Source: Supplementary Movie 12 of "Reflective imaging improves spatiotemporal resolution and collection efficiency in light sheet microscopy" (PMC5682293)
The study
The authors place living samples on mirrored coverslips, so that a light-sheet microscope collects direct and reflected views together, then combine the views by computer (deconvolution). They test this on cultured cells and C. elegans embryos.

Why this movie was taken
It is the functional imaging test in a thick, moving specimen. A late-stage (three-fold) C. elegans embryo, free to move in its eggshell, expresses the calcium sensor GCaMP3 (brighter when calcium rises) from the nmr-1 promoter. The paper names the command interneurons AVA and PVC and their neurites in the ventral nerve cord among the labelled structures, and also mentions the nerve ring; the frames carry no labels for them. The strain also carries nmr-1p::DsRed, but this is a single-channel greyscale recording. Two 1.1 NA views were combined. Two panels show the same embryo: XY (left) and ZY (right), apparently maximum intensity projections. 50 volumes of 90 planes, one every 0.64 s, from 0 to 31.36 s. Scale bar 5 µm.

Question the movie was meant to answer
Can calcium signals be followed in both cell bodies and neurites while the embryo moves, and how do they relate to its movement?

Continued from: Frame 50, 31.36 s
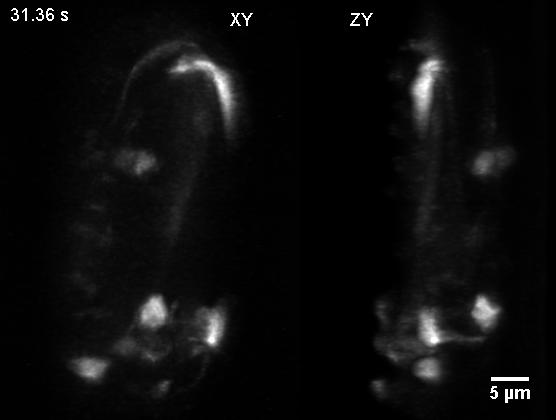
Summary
A three-fold embryo already has working body-wall muscles. Its nmr-1 neurons carry GCaMP3, which brightens when calcium enters depolarised cells. The embryo begins moving by about 1.3 s, and by 1.92 s two cell bodies brighten about 2.3-fold, almost in place, while neurites at the far fold about double. By 4.48 s a looped process, probably the nerve ring, is flanked by these two head neurons and leads into the cord. From about 2.6 to 11 s the head slides backward some 36 µm, unevenly, while cord beyond the bend slides the opposite way, as expected for a body passing around a fold in a confining shell. The pair dims during the first half of this slide. One cell recovers from 7.68 s and both climb to 10.24–10.88 s. The slide pauses, then reverses slightly near 15 s. The head then stays almost anchored while rear tissue slides, bends sharply (about 22–24 s) and slips back (about 26 s). The two head neurons change in opposite directions when the bend begins and again when it is released. As the embryo quietens after 28 s, the neurite bundle at the near fold about doubles in brightness, peaking near 30.72 s. Cell identities remain tentative.

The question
Partly. Cell bodies and neurites can be followed through large displacements: the head pair, ring and cord at 4.48, 8.32 and 13.44 s, and the cord at 31.36 s. Thin processes are lost during the fastest steps (6.40, 9.60–10.24 s). The best candidate calcium rises are the head pair by 1.92 s, which brightens with less than 1 µm of displacement in XY just before the head's long backward slide, and the near-fold bundle at 28–31 s, which barely moves. The pair's dimming and recovery during the slide are less secure, because the brighter cell's signal there also follows its depth, and blur and orientation remain alternatives without the DsRed reference. The first rise fits reports that backward movement in late embryos correlates with activity of backward command interneurons (PMC9448323). The relation is not simple, however: one head neuron stayed bright during rest and forward sliding, and the bundle rose during quiet. One embryo over 31 s cannot establish correlation or cause.

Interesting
1. The two head neurons rise together at 1.92 s and again by 10.24 s, yet at 23.04 and 26.24 s, when the rear bend begins and ends, they change in opposite directions. Later in life AVA left and right are electrically coupled but differ in membrane properties (PMC7544903). Coupling may be weak before hatching, they may be different cell types, or the bend may slightly turn the head. Confidence is low to moderate. Test with cell-specific markers, GCaMP/DsRed ratios and gap-junction mutants.

2. The near-fold bundle brightens after most sliding stops, while head signals change little. This could be local neurite calcium, activity in unseen neurons or preparation for another bend. Confidence is moderate for calcium and low for function. Test with ratio imaging, longer recordings and paralysed embryos, which would remove bending and compaction.

3. The head stays anchored while the rear moves, and two dim cells turn by perhaps 60° at 15.36 s while the head pair barely rotates. Body regions may be controlled separately, or the shell may constrain them unequally. Confidence is moderate for uneven movement and low for neural control. Test by tracking muscle nuclei alongside muscle calcium, then silencing command or motor neurons.

